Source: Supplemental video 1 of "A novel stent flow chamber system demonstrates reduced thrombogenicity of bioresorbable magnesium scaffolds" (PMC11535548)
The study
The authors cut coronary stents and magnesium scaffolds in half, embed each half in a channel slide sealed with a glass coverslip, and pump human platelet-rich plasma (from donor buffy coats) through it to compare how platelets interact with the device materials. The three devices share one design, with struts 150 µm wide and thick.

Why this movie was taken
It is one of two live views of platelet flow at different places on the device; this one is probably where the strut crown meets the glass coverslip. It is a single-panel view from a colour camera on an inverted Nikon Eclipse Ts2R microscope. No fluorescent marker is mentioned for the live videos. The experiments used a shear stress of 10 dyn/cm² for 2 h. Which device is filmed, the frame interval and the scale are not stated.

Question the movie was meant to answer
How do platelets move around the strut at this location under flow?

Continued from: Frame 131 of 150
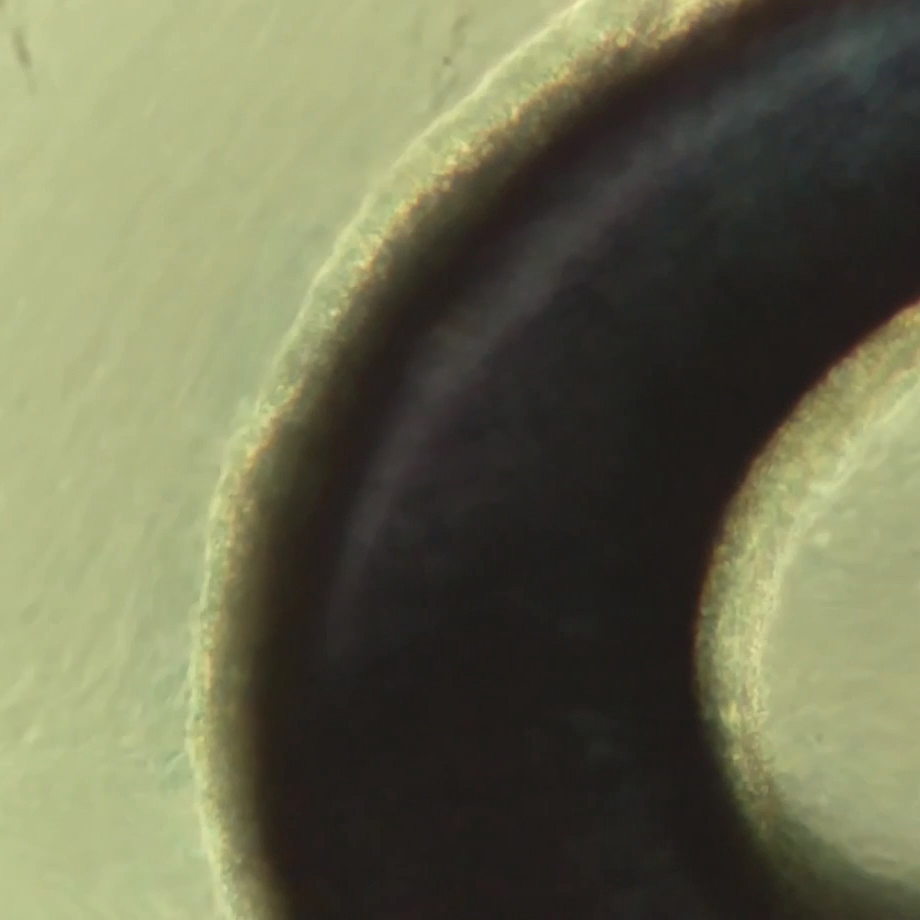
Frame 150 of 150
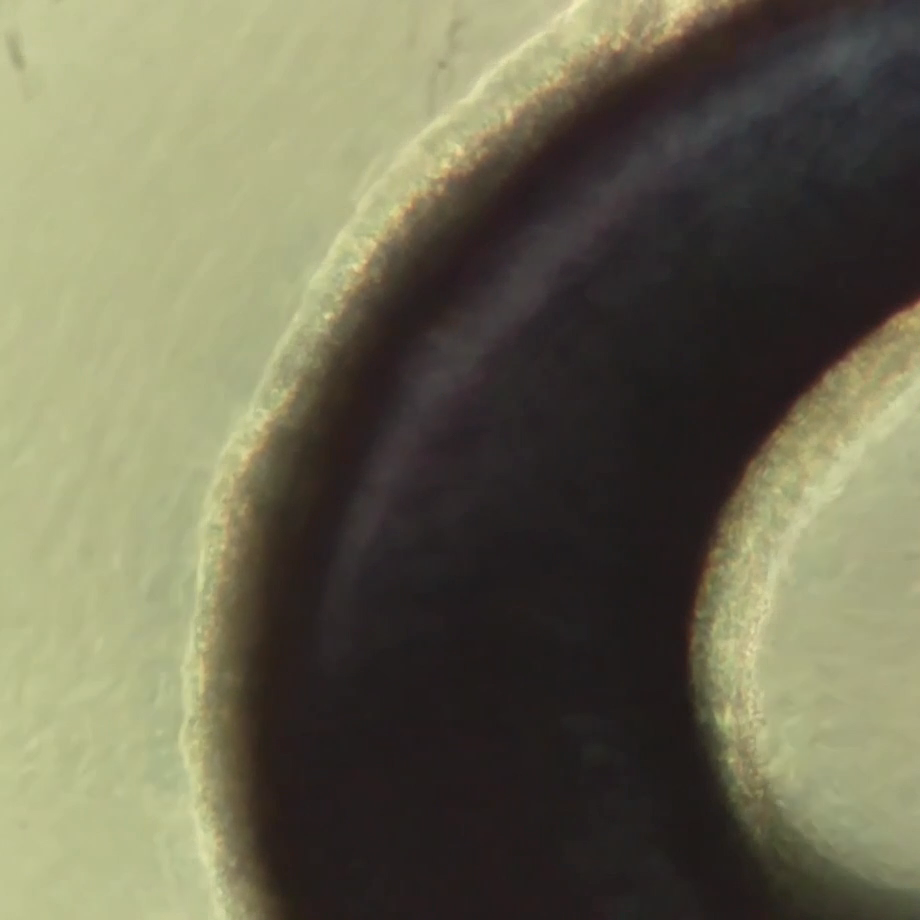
Platelets are still being exchanged on both sides of the crown as the clip ends, with no visible deposit. In the concavity, the body approaching the inner wall is lost near the rim, so whether it touched, turned aside or changed depth is unknown. Crosswise streaks and small bodies then alternate, as expected if plasma keeps renewing this recess. The fixed dark speck varies in contrast, and other dark bodies pass nearer the wall, but once the shared shift of strut and field is allowed for, it is still in its original place. It has held since the first frame, so it was attached before the clip began; it may be a platelet or debris, and it has recruited nothing.

At the outermost bend, streams along the two arms still meet and leave the wall, and the small dark bodies give way to short, slanted ones just off it. Strut and fixed specks shift together, and neither rim thickens.

Overall, the crown redirects platelets and slows them where the streams meet, without visibly retaining them. Single adherent cells, or deposition over the full 2 h, cannot be excluded.

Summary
Human platelets are carried in plasma around an opaque, curved strut, probably a stent or scaffold crown. Flow brings them to the surface and also pulls on weak bonds, so capture depends on how long they stay and on adhesion through adsorbed proteins, which this unlabelled view cannot show. Platelets run fast along the upper shoulder and slow toward the outermost bend; one larger body did so over frames 18–23, its steps falling from about 32 to 13 µm per frame (rates assume a 150 µm strut). Platelets on the other arm run the opposite way, toward the same bend (frames 15–16, 94–112 and 132–150). The streams meet there and leave the wall at about 4–5 µm per frame (frames 91–94), so the bend faces downstream. In the concavity, plasma moves toward the inner wall, slowly and obliquely in its upper part and at roughly 20 µm per frame deeper in. At frame 120 streaks briefly became compact bodies throughout, probably a momentary slowing of flow. One dark speck in the recess held its place for the whole clip. By frame 150 neither rim had thickened; strut and fixed specks shifted together.

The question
Largely answered for direction, partly for adhesion. Plasma crosses toward the inner wall of the crown, follows both arms around the outside, converges on the outermost bend and leaves there. The bend is thus a slow downstream meeting zone; no closed eddy is resolved. Compact bodies gather and disperse there (frames 17, 60–73, 94–112), favouring passage or brief contact over firm arrest. Pooled motion of platelet texture gives the directions, and a few bodies larger than single in-focus platelets support them. How plasma gets past the inner wall, over the strut or aside, is not visible. Depth and focus confound speed, and scale and frame interval are unknown. The movie cannot identify the device, compare materials, exclude single adherent platelets or show deposition over 2 h.

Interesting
1. Platelets repeatedly linger where the two streams meet, without forming a deposit (frames 17, 60–73, 94–112). In a computer model, platelets adhered mostly downstream in an array of stent struts (PMC7895599), so this is a plausible place for later capture. I am fairly sure of the converging flow, unsure whether short-lived bonds contribute. High-speed tracking with and without αIIbβ3 or GPIb blockade, alongside inert beads, would separate slow flow from adhesion.

2. Some bodies measure roughly 4–6 µm, if the strut is 150 µm wide in view (frames 22, 86–96 and 131). They could be small platelet aggregates, suggesting activation before the crown, or residual leukocytes. Focus makes size uncertain, so confidence is low. CD41, CD45 and P-selectin labelling, sampled upstream and downstream, would test this.

3. The flow seems to falter for about one frame at frame 120, when about 17 compact bodies stand out in the recess, and shoulder streaks change angle before resuming. A pump interruption is my best guess; a focus jump is possible. Such pauses would lengthen platelet contact with the strut, yet none visibly stayed. Confidence in the event is high, in its cause moderate. A pressure or flow log synchronised with the camera would test it.

